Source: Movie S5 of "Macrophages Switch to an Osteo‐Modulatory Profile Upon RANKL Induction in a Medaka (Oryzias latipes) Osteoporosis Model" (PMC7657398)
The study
The authors use living transgenic medaka (Oryzias latipes) embryos in which a heat-shock switches on RANKL, a signal that induces bone-resorbing osteoclasts. They film macrophages and osteoclasts, and test what happens when macrophages are depleted with liposomal clodronate.

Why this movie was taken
It is the control for the depletion experiment. The rankl:HSE:cfp/mpeg1:mCherry-F/ctsk:GFP embryo was injected with liposomes containing only PBS (the paper's scheme: injection at 9 days post fertilization, heat-shock at 10), then imaged by confocal from 1 day after heat-shock. Red: membrane-targeted mCherry driven by mpeg1, a macrophage reporter. Green: GFP driven by the cathepsin K (ctsk) promoter, an osteoclast reporter. Single panel. VC: vertebral column; AGM: aorta-gonad-mesonephros. White arrowheads were added by the authors. The clock is hh:mm and runs from 00:00 to 05:30 over 23 frames (about 15 min apart if evenly spaced). Scale bar 50 µm.

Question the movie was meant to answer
In a control-injected embryo with RANKL induced, what do the red-labelled and green-labelled cells do around the vertebral column over these hours?

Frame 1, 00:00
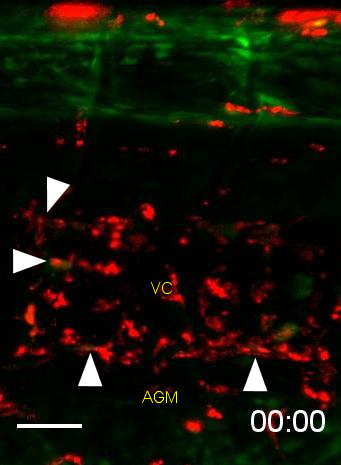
Ectopic RANKL is driving macrophage-lineage cells around this embryo's vertebral column toward bone resorption, and the ctsk reporter suggests that only a few have begun to respond. Known biology sets the scene: RANKL binds RANK on myeloid progenitors and switches on an osteoclast programme that includes cathepsin K, the protease that digests bone collagen. Medaka larvae normally have few or no osteoclasts at this age, so the heat-shock forces early differentiation beside newly mineralized vertebrae. Because the liposomes here carry only PBS, macrophages should survive, and the movie can show how an intact population behaves and whether its cells become osteoclasts.

One day after induction, mpeg1-positive macrophages crowd the vertebral column, line its dorsal and ventral borders and are sparser in the tissue just dorsal to it. Many look irregular or elongated, as expected of cells spread on tissue surfaces. At the arrowheads, weak ctsk signal lies with or next to mpeg1 signal, most clearly in one cell at the column's left side. These are probably macrophages entering the osteoclast programme, although tightly apposed or overlying cells could look the same. A faint, rounded ctsk-positive cell shows little mpeg1 signal. The fibrous dorsal ctsk-channel signal does not resemble osteoclasts and may be other expression or autofluorescence.

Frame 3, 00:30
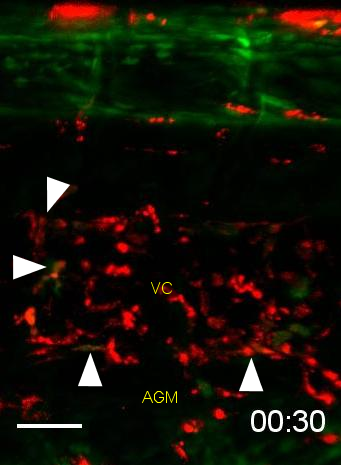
The macrophages are patrolling actively, while most ctsk-positive cells beside the vertebrae stay at their sites and remodel their shape. Within 30 minutes many mpeg1-positive cells around the column shift, stretch or round up, as expected of actin-driven crawling, so PBS liposomes have left a motile population. The double-positive cell on the column's left side barely moves but changes from a compact body to a branched one, sending processes ventrally. Both reporters extend into these branches together, which favours one cell expressing both over a chance overlap. It may be probing or spreading on the bone surface, though resorption itself is not visible.

At the ventral border, the thin spindle-shaped ctsk-positive cell holds its place while its bright mpeg1-positive neighbour changes shape, so these are probably two cells. Farther right, the compact double-positive body draws apart into two ctsk-positive bodies, about 15 µm apart by 00:30, both still carrying some mpeg1. Two cells parting or one cell dividing would look alike here. Near the AGM, a faint ctsk-positive cell seems to shift roughly 40 µm by 00:15 and lies beside a macrophage. If it is one cell, it is crawling, so not every ctsk-positive cell is anchored. ctsk signal shows no clear overall rise, and no fusion is evident.

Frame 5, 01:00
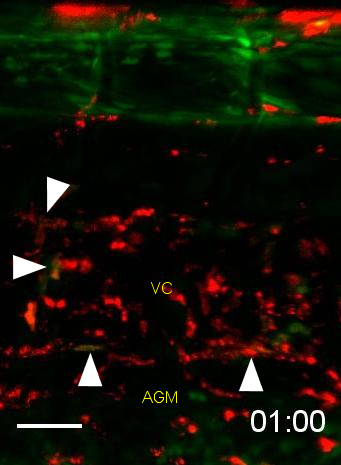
The intact macrophage population keeps patrolling while most ctsk-positive cells stay near the vertebrae, a contrast that fits osteoclast commitment favouring adhesion over roaming. The branched double-positive cell at the column's left side draws in its side branches within 15 minutes and becomes a narrow body with a faint ventral process. Its earlier branching was therefore reversible probing rather than steady spreading. A bright mpeg1-positive macrophage appears to cross roughly 30 µm to reach it, about 1 µm/min if this is the same cell throughout, and ends against it. This could be attraction, contact-based exchange or chance passage; both signals remain distinguishable, so fusion is not shown.

On the column's right side, the faint, rounded ctsk-positive cell breaks up and shrinks to about half its area as mpeg1-positive cells press against it. Macrophages may be clearing a failing ctsk-positive cell, as the authors report for dying osteoclasts in this model, but a cell sliding out of focus beneath them would look similar.

At the ventral border, the bright macrophage beside the spindle-shaped cell moves away. The spindle cell stays and keeps both reporters, supporting two separate cells and suggesting its mpeg1 signal is its own. The ctsk-positive cell near the AGM slows and rounds into a compact oval with little mpeg1 signal. ctsk-positive cells show no clear increase in number.

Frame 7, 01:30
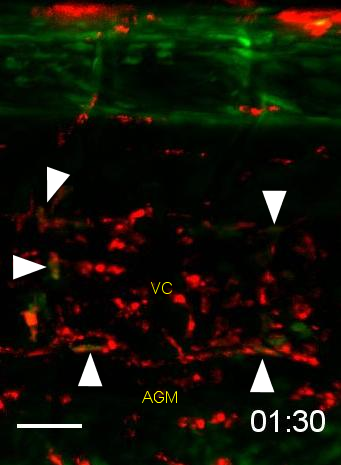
The intact macrophages make brief contacts with ctsk-positive cells and move on, while most cells with both reporters keep their positions. Beside the column's left side, the macrophage that had reached the double-positive cell separates from it, leaving a gap of roughly 15 µm. The double-positive cell stays compact and keeps both signals, so this contact did not produce lasting fusion; whether it passed a signal cannot be seen.

The faint ctsk-positive "ventral process" of that cell now looks more like a separate cell: it shifts ventrally, away from the double-positive body, and ends against a bright mpeg1-positive cell that carries weaker ctsk of its own. At the ventral border, mpeg1-positive cells or processes arch around the spindle-shaped cell, which holds its place, probably anchored to the vertebral surface.

On the right, the more dorsal of the two bodies that drew apart earlier rounds up. Since 00:30 its mpeg1 signal has fallen by about half while its ctsk has risen by about a quarter, as expected of a macrophage-lineage cell maturing, although a macrophage moving off it could also lower mpeg1. The last ctsk remnant of the shrinking rounded cell disappears among macrophages, which fits clearance or loss of focus.

The ctsk-positive cell near the AGM shifts about 25 µm as it dims and is not found at 01:30; it may be travelling or out of focus. Thin, weak ctsk signal at the dorsal border is newly marked, but it was partly visible earlier, so new differentiation is not established.

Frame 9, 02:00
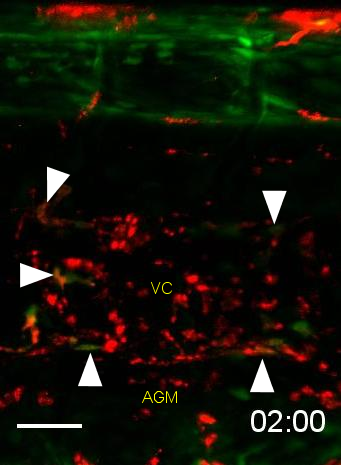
The double-positive cell at the column's left side switches from compact to strongly polarized, while its body slides only several micrometres ventrally. It starts a side process within 15 minutes and lengthens it to roughly 25 µm along the vertebra by 02:00. Cytosolic ctsk signal fills the process more than mpeg1 does, and actin-driven spreading or probing of the bone surface probably drives it. A bright macrophage moves in and stretches alongside, but remains distinct.

At the ventral border, the arching mpeg1 signal recedes and the spindle cell stays put, now mainly ctsk-positive. Much of the mpeg1 signal I earlier assigned to it therefore probably came from overlying macrophages. Its ctsk signal is now clearly stronger than at the start, and the rounded ventral-right cell is brightening too, a first sign of advancing differentiation. A rounded macrophage remains at the spindle's end, so contact persists without visible fusion. Farther left, the ctsk-positive cell and its bright neighbour look more continuous, which could mean one elongated cell or tight apposition.

Near the AGM, an elongated ctsk-positive cell appears at 01:45 and lies about 30 µm away by 02:00. It is probably crawling rather than merely passing in and out of focus.

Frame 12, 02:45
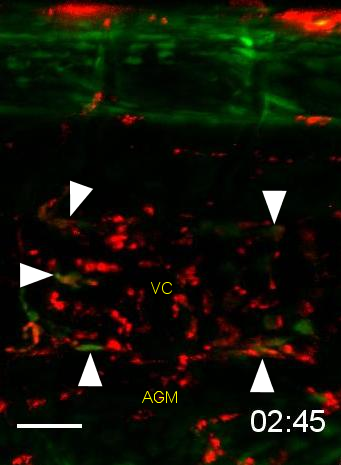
The intact macrophages keep touring the column while most ctsk-positive cells reach outward from fixed sites, probably probing the bone with actin-driven processes. The double-positive cell at the column's left side extends to roughly 40 µm at 02:15, its process curving ventrally, then shortens to about 30 µm by 02:30. The process tip is mpeg1-rich, perhaps because a thin process has much membrane and little cytosol, although a touching macrophage could look the same.

Between 02:30 and 02:45 the ctsk-positive cell near the ventral-left edge changes abruptly: a thin ctsk-positive strand runs roughly 20 µm dorsally, with fainter signal toward the spindle cell. The strand carries little mpeg1, while the mpeg1-rich, more weakly ctsk-positive part below becomes forked, so two apposed cells now look more likely than the one elongated cell I considered.

The ctsk signal is now rising around the column. It is markedly stronger in the stationary spindle cell, and the ctsk-positive area around the column is about a third larger than near the start, while the fibrous dorsal signal has not risen. This fits advancing differentiation better than a general brightening.

The cell near the AGM is an exception to anchoring: it travels about 50 µm between 02:00 and 02:30, roughly 1.6 µm/min, and reaches a group of macrophages by 02:45. No fusion is evident.

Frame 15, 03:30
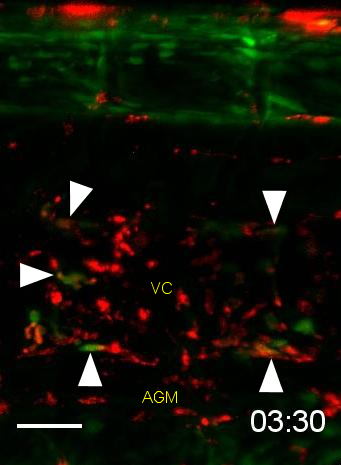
The osteoclast programme keeps strengthening around the column while ctsk-positive cells extend and withdraw processes rather than settle into a stable spread shape. ctsk rises further in the spindle and rounded ventral-right cells without an obvious change of position. Near the ventral-left edge, the ctsk-positive strand lasts about 30 minutes, then withdraws between 03:15 and 03:30 into a rounded end on the forked double-positive part. The weak double-positive cell at the dorsal-left border keeps its dorsal hook, though the hook thins and loses mpeg1 signal at 03:30. The cell at the column's left side reshapes its branches in place while a macrophage draws close, then shifts away.

At the dorsal-right border, a faint ctsk-positive strand can be followed ventrally by 03:30 toward a rounded macrophage. That macrophage has slid about 15 µm ventrally, trailing a thin mpeg1-positive thread, so part of the link may be its own tether.

At the ventral-right border, separate streaks condense into a more compact double-positive body, through contraction, closer apposition or overlap; fusion remains unproven. The spindle cell stays beside its macrophage, which by 03:30 appears continuous with a long mpeg1-positive strand, perhaps a neighbour. The ctsk-positive cell near the AGM pauses beside the macrophage group it reached. Nearby macrophages round up and keep moving.

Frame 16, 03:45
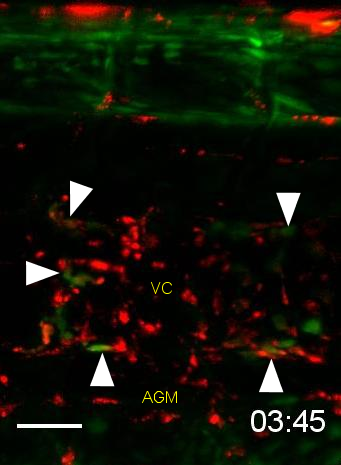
The osteoclast-fated cells keep remodelling their contacts within 15 minutes, extending in some places as they withdraw in others. The whole trunk drifts about 5–6 µm, and I discount that as cell movement. Near the ventral-left edge, the ctsk-positive rounded end leaves the forked cell, which draws in its fork and stays compact with both signals. Just beside it, the formerly faint ctsk-positive cell now shows as a strand of roughly 25 µm, reaching dorsally toward an mpeg1-positive macrophage. The end may have joined this strand, or the strand may have come into focus. Either way, two apposed cells fit better than one polarized cell.

The cell at the column's left side sends a ctsk-rich process dorsally to meet a macrophage. The spindle cell and its macrophage stay in contact, but the long mpeg1-positive strand is lost, by retraction or departure of a neighbour. At the ventral-right border, the compact body resolves into streaks again, which argues against fusion at 03:30.

Near the AGM, the ctsk-positive cell leaves the macrophages and turns back, covering roughly 20 µm against the drift. It is still roaming, unlike the ctsk-positive cells on the vertebrae, whose signal continues to rise.

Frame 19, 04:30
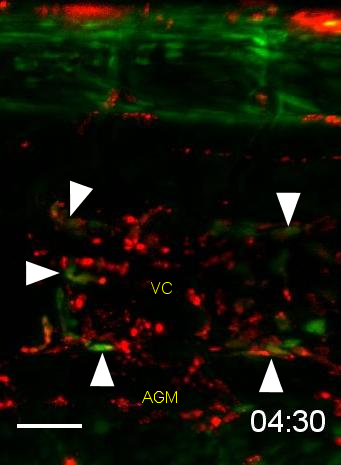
Most ctsk-positive cells keep probing from fixed sites while their differentiation reporter strengthens and macrophages move around them. The ctsk-positive area around the column grows by about a fifth from 03:45 to 04:30, with brighter spindle, ventral-right and dorsal-right signal. The fibrous dorsal signal stays level, so this is probably continued differentiation.

Near the ventral-left edge, the macrophage touching the ctsk-positive strand leaves it by roughly 10–15 µm, and by 04:15–04:30 the strand stands out as a slender process about 40 µm long. It has probably extended, although the macrophage's departure may also have uncovered part of it. Its persistence with little mpeg1 signal strengthens the reading that it is separate from the double-positive neighbour, which itself elongates and bends.

The spindle cell keeps its place and its macrophage contact, while a small double-positive patch appears at its opposite end by 04:00 and persists, narrowing the gap to the strand's base. This could be a short process or a third cell; fusion is not shown. The ventral strand from the dorsal-right border is clear at 04:00–04:15 but at 04:30 shows a gap, leaving a separate ctsk-positive patch.

The cell near the AGM travels back about 40 µm by 04:15, then halts. Over the column, macrophages form thin, beaded mpeg1-positive trails at 04:00–04:15, probably stretched processes or cells strung together, which are largely gone by 04:30, leaving rounded bodies.

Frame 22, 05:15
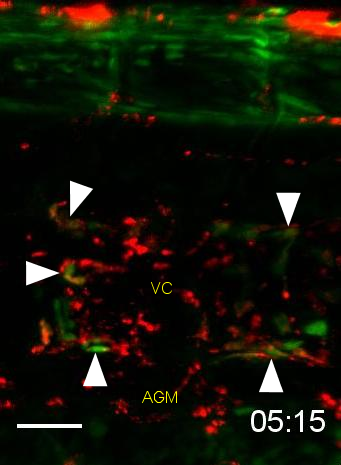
The osteoclast-fated cells on the vertebrae make local contacts rather than migrate, probably by cycling actin-driven protrusions on the bone surface, and their ctsk signal keeps rising. The rise is clearest along the right side, where double-positive patches at the dorsal border become conspicuous and the ventral streaks brighten. The ventral process from the dorsal-right border reconnects by 04:45 and again reaches roughly 30 µm. A thin, partly mpeg1-positive thread leads on toward a stationary rounded macrophage and may be that macrophage's tether, so the two may be touching.

The spindle cell slides roughly 4 µm toward the ctsk-positive strand, loosening contact with its macrophage. From 05:00 a double-positive arch lies over it and reaches the strand's base. This makes the earlier patch look more like a process or interposed cell linking the two, but the spindle keeps its own outline, so fusion is not shown.

The cell at the column's left side shortens into a hook, and the ventral-left double-positive cell thickens as it shortens. The once-roaming ctsk-positive cell near the AGM stays where it stopped. Macrophages over the column still separate and regroup, but their pattern now changes less from one interval to the next than it did in the first hour.

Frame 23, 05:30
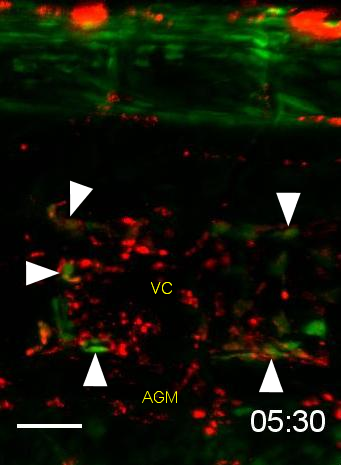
The osteoclast-fated cells on the vertebrae end the movie still remodelling from fixed sites, with the strongest ctsk signal of the sequence. At the dorsal-right border, the process separates again within 15 minutes into a border cell and a ctsk-positive patch, with a faint thread still leading toward the stationary macrophage. The gap also opened at 04:30, so a separate cell that intermittently touches the border cell is as likely as one process thinning in its middle. The cell at the column's left side draws in its hook, concentrating ctsk signal in a rounder body, while the mpeg1-positive strand beside it breaks into separate bodies. The spindle cell, its overlying arch and the slender strand persist without clear fusion, and the ventral-right streaks only rearrange.

Over 5.5 hours, macrophages surviving PBS liposomes keep touching ctsk-positive cells, although bright mpeg1 signal around the column thins and rearranges less toward the end. The ctsk-positive area there grows about 2.5-fold while the fibrous dorsal signal stays level, so differentiation probably advances in this embryo. Most ctsk-positive cells stay beside the vertebrae; one near the AGM travelled tens of micrometres before halting. Stable double-positive cells support a macrophage-lineage origin, but no mpeg1-only cell is clearly followed switching on ctsk, and resorption is not visible.

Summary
RANKL pushes macrophage-lineage cells toward an osteoclast programme, and the ctsk reporter rises steadily around the vertebral column before any resorption is visible. At 00:00, mpeg1-positive macrophages crowd the column and only a few cells show weak ctsk. By 05:30 the ctsk-positive area there is about 2.5-fold larger. The spindle cell is about four times brighter, the rounded ventral-right cell about three times, and more sites show signal, especially on the right. The fibrous dorsal ctsk signal does not rise, which argues against a general brightening; focus drift in single cells remains possible.

Macrophages crawl, round up, touch ctsk-positive cells and leave, as at the column's left side (01:00–01:30). Most ctsk-positive cells stay beside the vertebrae and remodel protrusions: the left-side cell extends to roughly 40 µm at 02:15 and shortens again, a ventral-left strand withdraws by 03:30, and a neighbouring one reaches about 40 µm by 04:30. The exception is a ctsk-positive cell near the AGM, which travels about 50 µm between 02:00 and 02:30, turns back after 03:30 and halts at 04:15. Toward the end, bright mpeg1 signal around the column covers a third to a half less area and rearranges less. Fusion was never shown.

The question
In this control, macrophages remain present and motile around the column, while ctsk-positive cells increase in signal, mostly hold local positions, change shape and make repeated macrophage contacts. The movie answers this clearly for motility (00:00–01:30), positions (00:00, 02:45, 05:30) and the ctsk rise (00:00 against 05:30). It answers only partly whether macrophages become osteoclasts. Cells carrying both signals at the left side and ventral-left edge support that origin, but overlap in crowded areas remains possible and no mpeg1-only cell is clearly followed switching on ctsk. The companion macrophage-depleted embryo has few mpeg1-positive cells at the column and no such ctsk rise, which fits a need for macrophages. One embryo of each kind cannot measure that effect, and neither shows the function of the contacts or bone resorption.

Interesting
First, ctsk-positive cells cluster at two levels along the column, roughly 170 µm apart, while macrophages also occupy the region between. Local bone or stromal cues, perhaps at the arch bases, may favour differentiation or retention. I am moderately sure of the pattern and unsure of the cause; live bone staining and a map of RANKL-linked CFP would test it.

Second, the rounded ventral-right cell can be traced back to a double-positive body that drew apart into two by 00:30. Its mpeg1 falls by about half by 01:30 and its ctsk then climbs to the end. It may have lowered mpeg1 while maturing, although an overlying macrophage could have supplied the early mpeg1. I am fairly sure of the ctsk rise and less sure of the switch. Photoconversion lineage tracing with TRAP staining would help.

Third, contacts between macrophages and ctsk-positive cells recur without visible fusion, and on the right a rounded ctsk-positive cell shrinks among macrophages and is gone by about 01:30. That could be clearance of a dying cell, which the authors show in a later-stage movie, or loss of focus; my confidence is low. Faster volumetric imaging with a cell-death reporter, contact rates compared with randomized tracks, and local macrophage ablation would test what the contacts do.

